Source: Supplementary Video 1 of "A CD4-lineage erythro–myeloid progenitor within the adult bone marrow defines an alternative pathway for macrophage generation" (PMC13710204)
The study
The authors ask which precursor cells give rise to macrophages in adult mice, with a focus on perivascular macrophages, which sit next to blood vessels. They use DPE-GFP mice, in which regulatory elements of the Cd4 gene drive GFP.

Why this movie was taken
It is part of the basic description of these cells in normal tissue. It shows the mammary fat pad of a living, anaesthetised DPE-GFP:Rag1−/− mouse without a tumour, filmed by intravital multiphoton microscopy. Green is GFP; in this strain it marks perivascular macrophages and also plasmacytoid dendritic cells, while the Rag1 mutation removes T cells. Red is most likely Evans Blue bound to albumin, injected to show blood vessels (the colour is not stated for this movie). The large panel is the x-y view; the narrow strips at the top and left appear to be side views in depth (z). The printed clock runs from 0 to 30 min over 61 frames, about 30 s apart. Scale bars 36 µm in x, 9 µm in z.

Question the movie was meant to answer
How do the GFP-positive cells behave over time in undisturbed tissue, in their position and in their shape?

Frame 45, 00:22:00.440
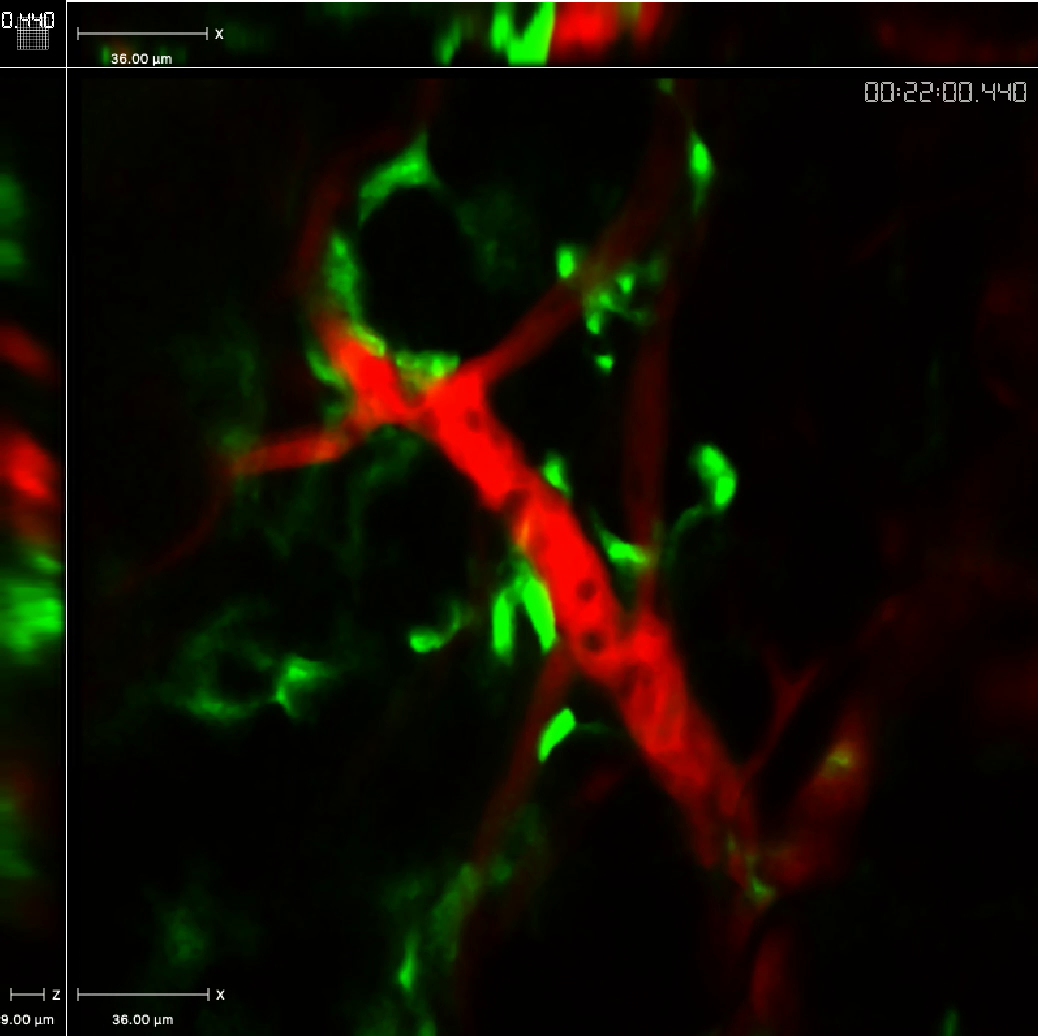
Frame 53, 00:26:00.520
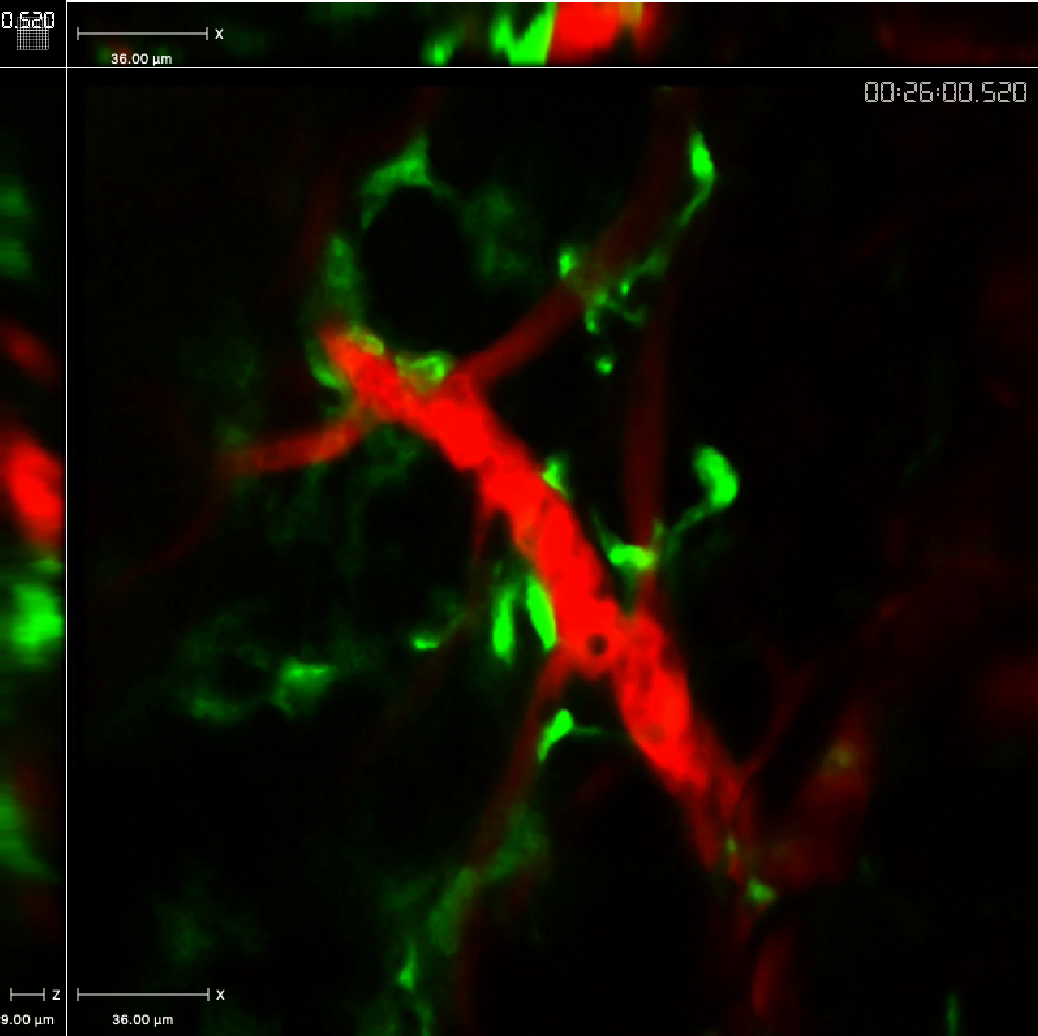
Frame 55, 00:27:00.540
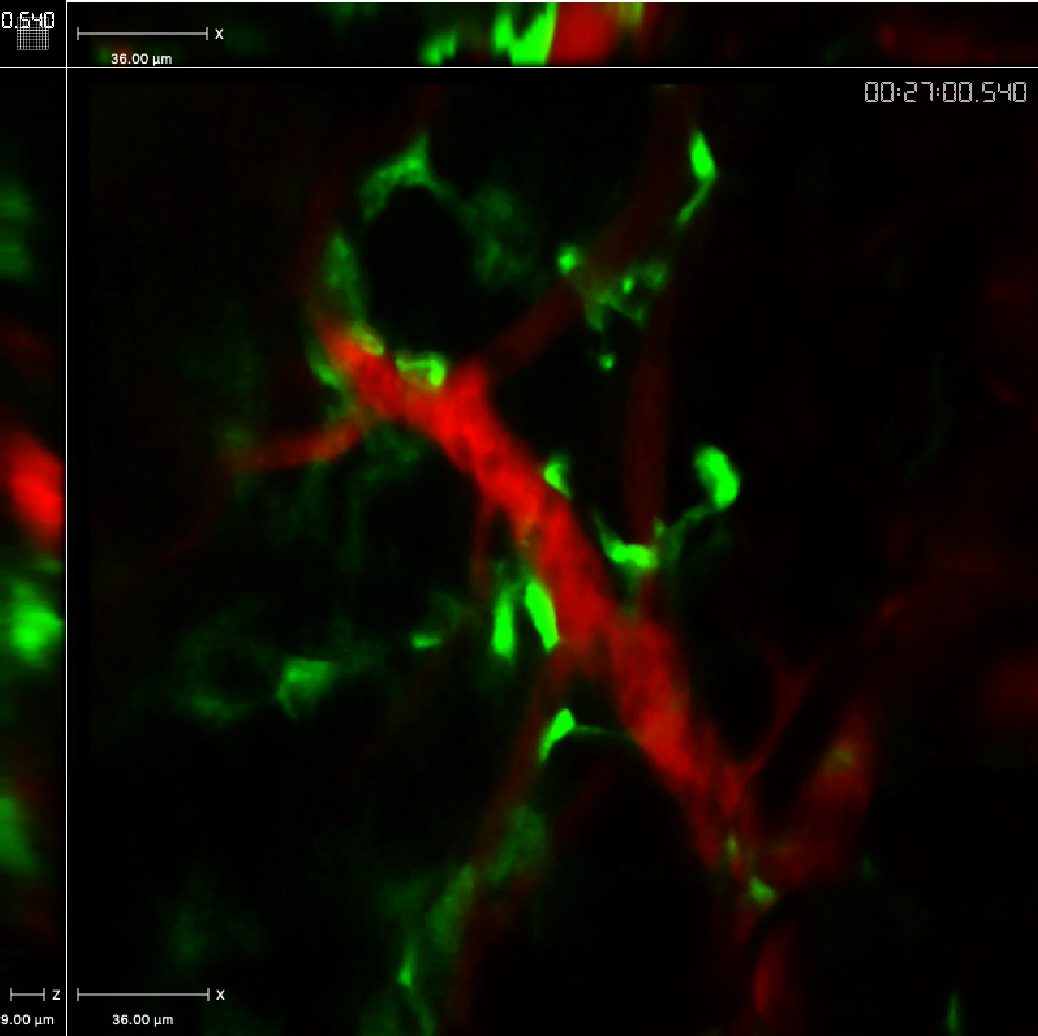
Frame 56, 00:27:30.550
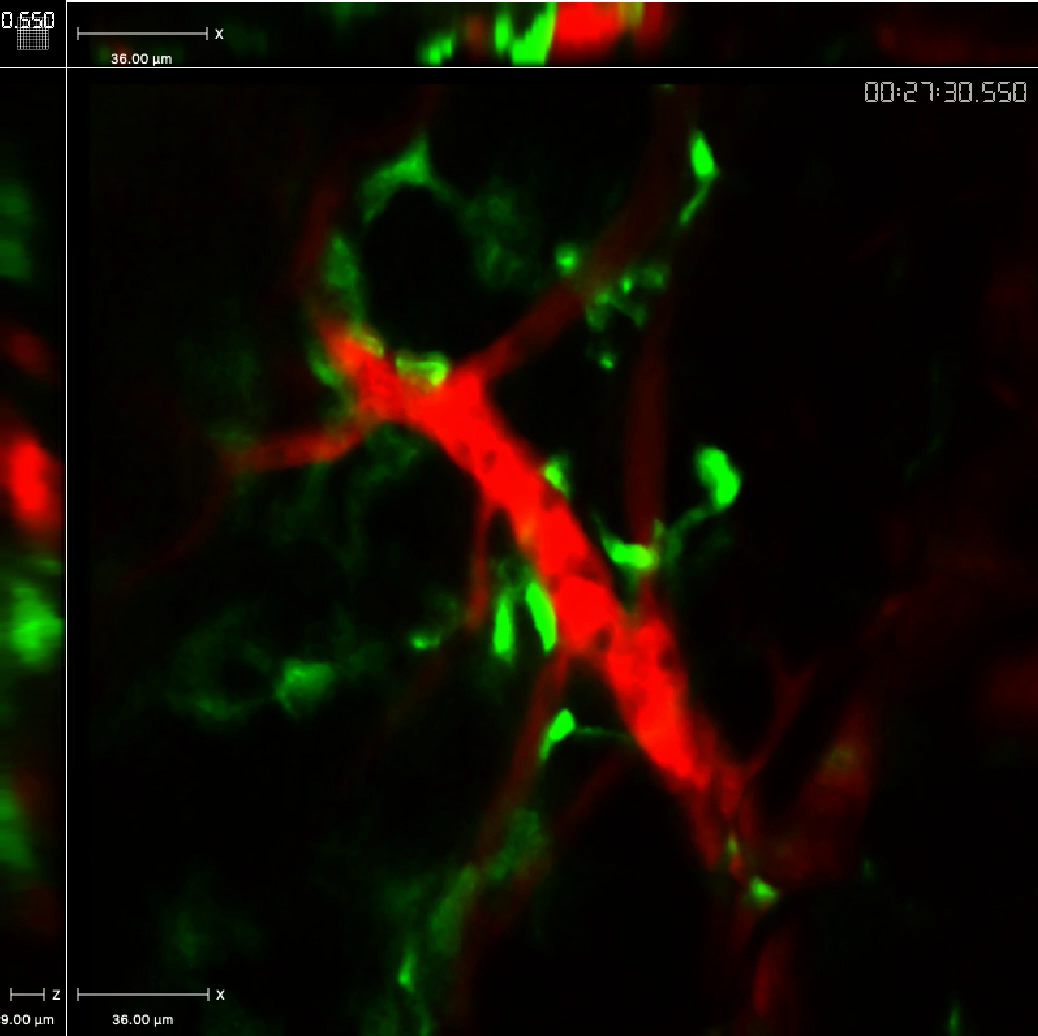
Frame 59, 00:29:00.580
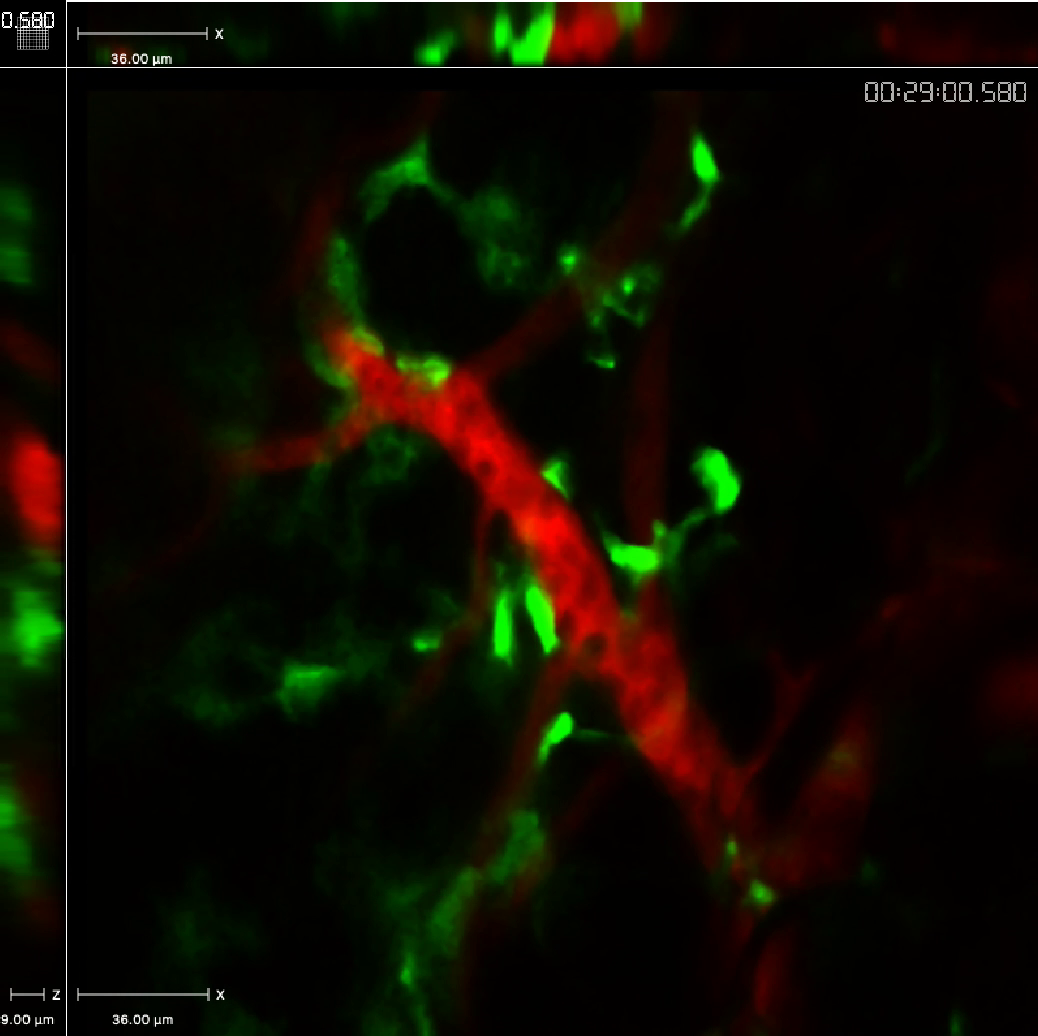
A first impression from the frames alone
A tracer-excluding body about 6 µm across stays at one fork for about ten minutes while the plasma around it is exchanged. Seen: an elongated, then sharply round, tracer-free body sits at this fork from about 20:30 to 30:00. It shifts only 2–3 µm while plasma around it dims and refills repeatedly (22:30–23:00, 27:00–27:30, 29:00–30:00), and it is faint at 26:30–27:00. Neighbouring bodies last only minutes. Known: leukocytes adhere or crawl in venules, and macrophages marked by this reporter guide neutrophils in infected skin (PMC4961461). Inference: a leukocyte is held at a preferred site beside a perivascular macrophage in unchallenged fat. Tissue-preparation injury, eddying flow at the fork or serial replacement by different cells could give the same picture.

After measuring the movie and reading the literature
One blood cell lingers in a fat venule
In a vessel of surgically exposed, tumour-free mouse fat, one dye-excluding object of blood-cell size stays at a branch point for at least four and probably ten minutes; it is most likely an ordinary white blood cell stuck to the wall, and nothing shows that the nearby macrophage holds it.

Three tests that the leukocyte reading needs cannot be run on this file: a cell label, the depth position, and faster filming. The test of the macrophage link could be run and went against it.

What is seen is one body, at one fork, in one movie. A tracer-free spot can be linked without a break from frame 41 to frame 61, about ten minutes, in 12 of 12 analysis settings. It is firmest in frames 45-53: a disc about 5 µm across whose centre moves little more than 1 µm along either axis. Before that it is an oblique band, at 54-55 it nearly fades, and by the end it has moved, a net 5 µm for the whole track. One changing cell, or one cell replaced by another, would both look like this. I therefore claim four minutes for one cell and call ten probable.

The surrounding brightness really changes. The trunk dims and refills, and the lower branch brightens threefold, while a separate vessel and the green cells stay roughly level. This argues against a light fault and moderately against a freely floating cell. Slow flow with passive trapping at the fork remains the main rival.

Leukocyte identity and adhesion are inferred. In x-y the disc has bright plasma all round it, so wall contact is not seen, and neither side view crosses it. A fixed macrophage protrusion, as in skin, is unlikely because the site was occupied in only 7% of frames 1-29. The same number also weakens the idea of a standing preferred site, although another body lay close by in frames 32-36.

The macrophage is 10 µm away, but half of the lumen is as close to GFP. Of tracks lasting at least five frames, 4 of 11 are that close, no more than chance (P = 0.89; 0.50-0.91 over settings). Dwell and distance correlate weakly, -0.10 to -0.20, in the direction the link would predict. In the tumour movie, dark bodies hold three positions for 24-42 frames at 50-72 µm from GFP cells, though cells may be merged there and the vessel is not naive.

The paper's text describes Video 1 only as sessile macrophages with scanning dendrites; Fig. 1c itself could not be viewed. The nearest paper opened, PMC5742122, gives stays of about 9 to 20 minutes for patrolling monocytes in resting vessels. Tissue here was exposed surgically. The finding is real but ordinary: a probable adherent leukocyte, one unlabelled example, no special mechanism shown.

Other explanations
1. Two or more cells in turn within frames 41-61: about 35% (overlaps the best explanation). For: changes at 44-45, 54-56 and 60-61; earlier body at 32-36. Against: unbroken track in 12 of 12 settings, 1-2 µm offsets. 
2. Passive trapping at a flow-division point, or a red cell in near-stagnant blood: about 20%. For: at a fork, seen within the lumen, a dark band crosses the fork at 41-44, individual cells visible at all. Against: position kept while trunk and branch brightness change. 
3. Tracer-free protrusion of a GFP-negative macrophage, or a wall fold: about 7%. For: such holes are known in steady-state skin, and most of the dextran-capturing cells there are GFP-negative in this strain (PMC4961461). Against: occupied in only 0.07 of frames 1-29; no stalk seen, though depth is unavailable. 
4. Focus or display artefact: about 3%. Green sharpness steady, shifts about 0.5 µm. 
5. Macrophage-guided arrest (a subset of the best explanation): under 5%. For: two of the longer-lived dark spots lie next to the same macrophage (9.9 and 2.8 µm), and the weak negative correlation. Against: chance-level count, 4 of 11, and the tumour movie.

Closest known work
PMC5742122 (opened, passages) is nearest: patrolling monocytes on resting endothelium stay about 540 s (kidney cortex) to about 1,200 s (mesenteric venules), glomerular dwell 15-20 min. Same: stays of this length without challenge. Differs: labelled cells, other organs, mostly moving. Left as new: only a single unlabelled example in mammary fat. 
PMC5438556 (opened, passages): steady-state rolling in venules; no fork dwell in the passages read. 
PMC4961461 (opened): tracer-excluding macrophage protrusions in skin; about 80% of dextran-capturing cells are GFP- in DPE-GFP mice. It only quotes Abtin 2014 for neutrophil guidance, so the first reader's citation is second-hand; Abtin 2014 was not found and not opened. 
Not opened, search openings only: PMC11473146, PMC13700212, PMC9672103, PMC4740757. Fork-adhesion and fat searches gave no direct match.

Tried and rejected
Depth from the side strips: they miss the body. Frame-to-frame pattern correlation: fork 0.83 v 0.54-0.74 at most points, but an edge site gives 0.97 from static walls, so not relied on. Raw contrast runs were as long as 14-19 frames at vessel edges; masked tracks used instead. Even these keep one edge track of 11-16 frames beside a GFP cell (x about 400-425, y about 380-390), which counts in favour of the macrophage link in the 4 of 11 but is probably wall. Dark spot at (545,569), frames 27-39: in a notch of the macrophage; may be the cell itself or wall. Track lengths fall with stricter linking and with saturation, so 'brief' neighbours are partly a detection limit. Tumour-movie tracks may join cells; display saturated.

